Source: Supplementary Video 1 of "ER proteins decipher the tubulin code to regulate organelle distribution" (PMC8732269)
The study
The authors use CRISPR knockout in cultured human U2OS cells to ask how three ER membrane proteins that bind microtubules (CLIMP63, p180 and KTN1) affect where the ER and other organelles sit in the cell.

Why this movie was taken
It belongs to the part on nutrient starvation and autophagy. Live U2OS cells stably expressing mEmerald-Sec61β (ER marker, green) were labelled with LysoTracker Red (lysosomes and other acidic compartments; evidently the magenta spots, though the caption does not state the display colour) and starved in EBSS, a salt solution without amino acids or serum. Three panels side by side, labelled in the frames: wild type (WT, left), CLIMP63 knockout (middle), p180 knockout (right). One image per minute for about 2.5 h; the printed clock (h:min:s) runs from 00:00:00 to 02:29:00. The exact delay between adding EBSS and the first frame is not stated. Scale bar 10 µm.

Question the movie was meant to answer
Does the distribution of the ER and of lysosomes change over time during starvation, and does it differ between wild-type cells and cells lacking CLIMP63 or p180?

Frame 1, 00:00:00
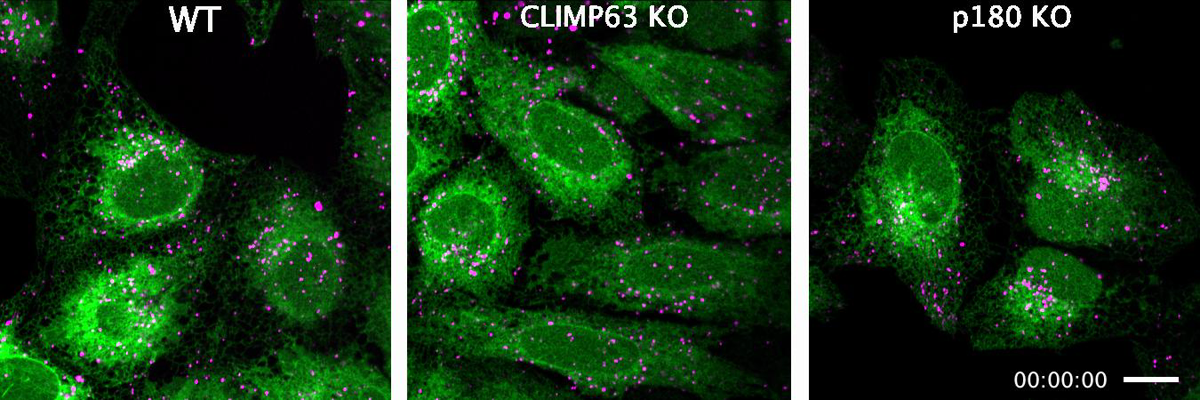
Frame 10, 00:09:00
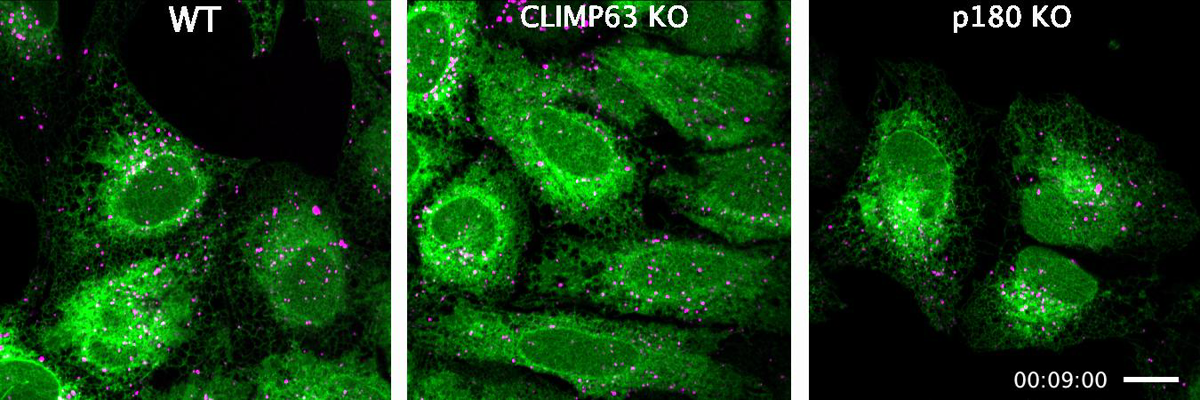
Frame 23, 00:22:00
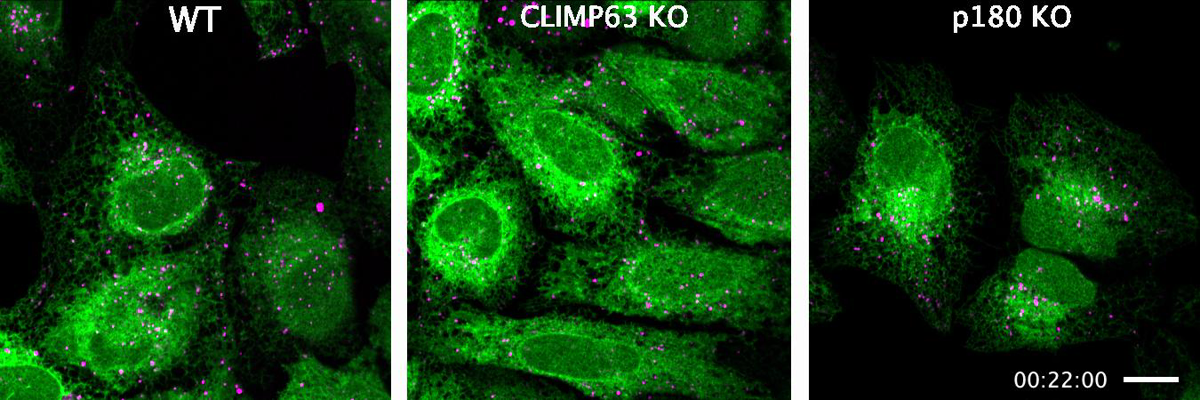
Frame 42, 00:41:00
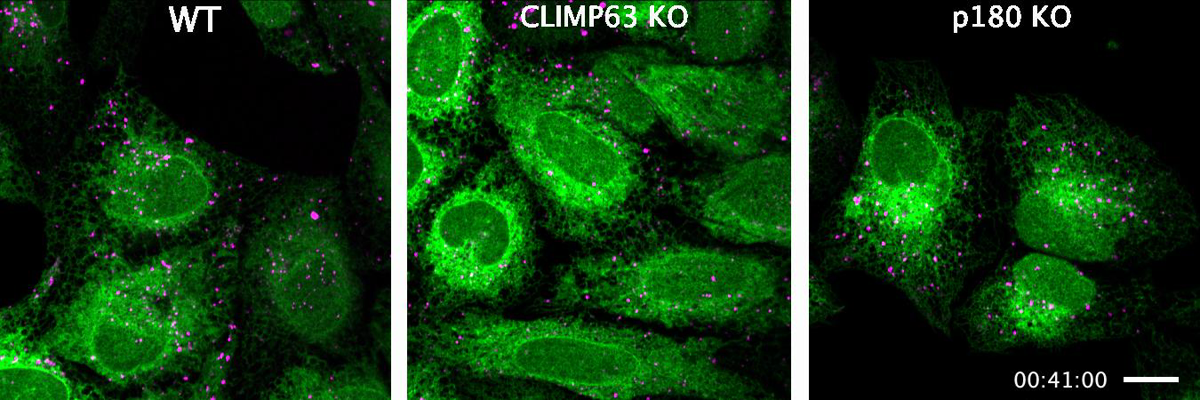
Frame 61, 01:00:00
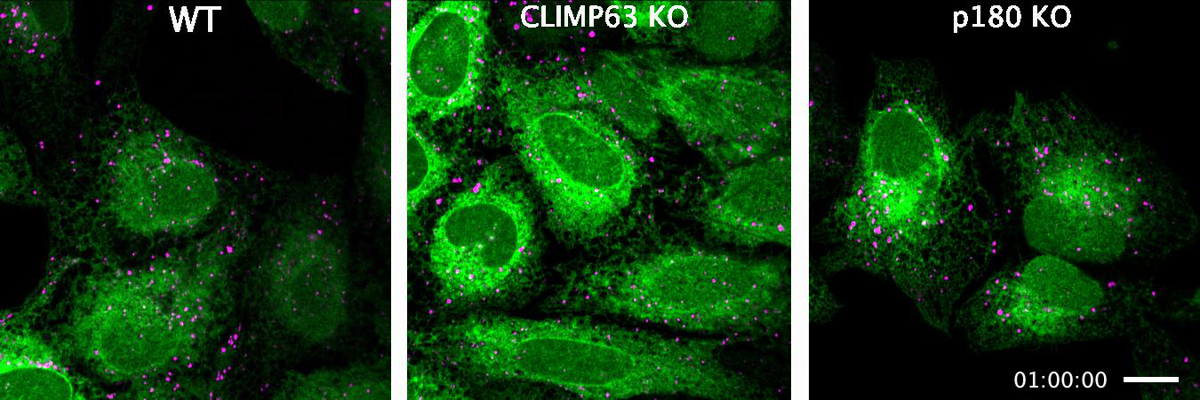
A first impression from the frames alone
Acidic compartments decline in all genotypes, then large ones recover. Detectable spots fall by about 20–40% in the first 22 minutes in all three panels, and spots over 1 µm become rarer by 00:20–00:40. Large spots are common again in the second half. Simple bleaching or dye loss predicts a continuing fall, not the return of large bright spots. Lysosomes may be consumed by fusion or tubulation and later rebuilt as bigger autolysosomes, or acidity may dip and recover after medium change. Focus and dye re-equilibration remain possible. The shared timing suggests a step that needs neither CLIMP63 nor p180.

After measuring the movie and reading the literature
Acid-dye spots dim, then often return, during starvation
In all 13 starving cells measured, the dye spots marking acidic compartments lost a quarter or more of their summed brightness within about 20 minutes, and in 9 of the 13 this later partly or fully recovered, but without a fed control the loss cannot be told from fading or washing out of the dye.

The tests that would decide the cause are missing: a fed medium-change control, a lysosomal protein or ratiometric pH marker imaged with the dye, and a bleaching standard. There is one field per genotype and no other movie. What follows separates what is seen from what is inferred.

Seen: starving U2OS cells lose LysoTracker signal early. In 13 of 13 cells (3 wild type, 7 CLIMP63 knockout, 3 p180 knockout) summed spot brightness falls to 0.29-0.73 of its start by frames 18-27, and spot number falls too, to 0.55-0.93. In 9 of 13 cells the signal later rises, but in 4 it does not, and only 4 of 13 end at 0.9 or more of their start. Large spots become rarer in all 13, exceed their trough again in 12 and reach their starting number in 7. The first reader's description therefore holds for the panels but not for every cell. The fall is shared; the turning point is not (frames 65, 36 and 24), and the wild-type delay coincides with dimming of the ER and blurred nuclear rims.

Untested: why. Individual spots linked between frames dim by about 29-36% over 20 minutes, in the same direction in 13 of 13 cells but beyond two standard errors in only 3. That favours dye leaving or fading in existing compartments after the medium change. Three results do not help this reading: histograms fit loss of spots better than uniform dimming, although clipping weakens that test; one large spot held its area; and a large-spot area test was too noisy to show any early dimming. Consumption by fusion therefore stays possible, though large spots should then have become commoner. A brief pH rise would look the same as dye loss; published withdrawal experiments report acidification instead.

Focus alone does not explain the fall, because ER signal stayed at 0.88-1.23 in all 13 cells. It may aid the rise, since ER brightened too in 4 of 9 recovering cells. The paper's LysoSensor endpoint, about 1.8-fold higher in EBSS, makes starvation acidification a likely contributor. True enlargement is not shown: unsaturated spots keep their half-maximum area.

The source paper plots lysosome position and endpoint acidity, not this course. The nearest paper opened reports fewer, then larger lysosomes over hours of starvation. What remains is a short, dye-based dip of uncertain origin: of modest interest, mainly a caution when reading LysoTracker intensity soon after a medium change.

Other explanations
A. Lysosomes consumed by fusion and later rebuilt, about 20%. For: number falls in 13 of 13 cells; histogram fits favour number; large spots return. Against: linked spots dim; large spots become rarer during the fall (13 of 13 cells), where coalescence alone would make more; the opened reformation study works at 4-12 h. Untested: no protein marker or fusion block.
B. Transient pH rise then re-acidification, about 15%. Indistinguishable here from dye loss. Against: amino-acid or glutamine withdrawal is reported to acidify promptly.
C. Focus or movement out of plane, about 15% as main cause. For: in WT the ER falls to about 0.71 near frame 65 and returns with blurred nuclear rims; ER rises with spots in 4 of 9 recovering cells. Against: at frames 18-27 ER is 0.88-1.23 in all 13 cells, and 1.11-1.23 in all 7 CLIMP63 KO cells, while spot signal is 0.29-0.73; 5 of 9 recover without an ER rise above 0.1.
D. Monotonic bleaching alone: does not explain the 9 of 13 rising cells; could suffice for the other 4.
E. Display rescaling over time: not excluded; differing recoveries among cells within one panel argue against it.

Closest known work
Nearest, opened: PMC7078236: amino-acid starvation lowers lysosome abundance and, in mCherry-marked lysosomes tracked over 4 h, gives inward movement and larger structures. Same: fewer, then larger compartments in starvation. Different: protein marker, hours. Left as new: only a dip in acid-dye signal within about 20 min and its partial return, seen in one movie and of untested cause.
Also opened: PMC9819001, glutamine/amino-acid withdrawal acidifies lysosomes, supporting the rise and opposing an early pH rise. PMC9385660, mTOR inhibition raises LysoTracker and lowers pH through V-ATPase assembly; no dip in the passages read. PMC6697732, enlarged autolysosomes and lysosome reformation, 4-12 h. PMC11599452, vesicle fusion promotes lysosome acidification. PMC12872001, autophagy time courses; no lysosome-dye course found with the words searched.
Abstract only, not opened: PMC7254985 (LysoTracker photostability a concern); PMC8610251 (fusion/fission balance sets number and size).

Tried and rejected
First measurement script returned nothing and was rewritten. Off-cell debris as bleach standard: too dim and unsteady (713 to 471 to 678). Large-spot area as a bleach-resistant test: no difference from the late null in any panel, standard errors 0.7-1.0, uninformative. Histogram model: favours number over dimming but clipping weakens it. Half-maximum size: flat, enlargement not shown. Shared minimum timing: rejected for WT versus CLIMP63 KO, with WT focus as a confound. Rise in every cell: rejected, 9 of 13. Ten literature searches gave no report of a 20-min LysoTracker dip and return; this is weak evidence of absence.

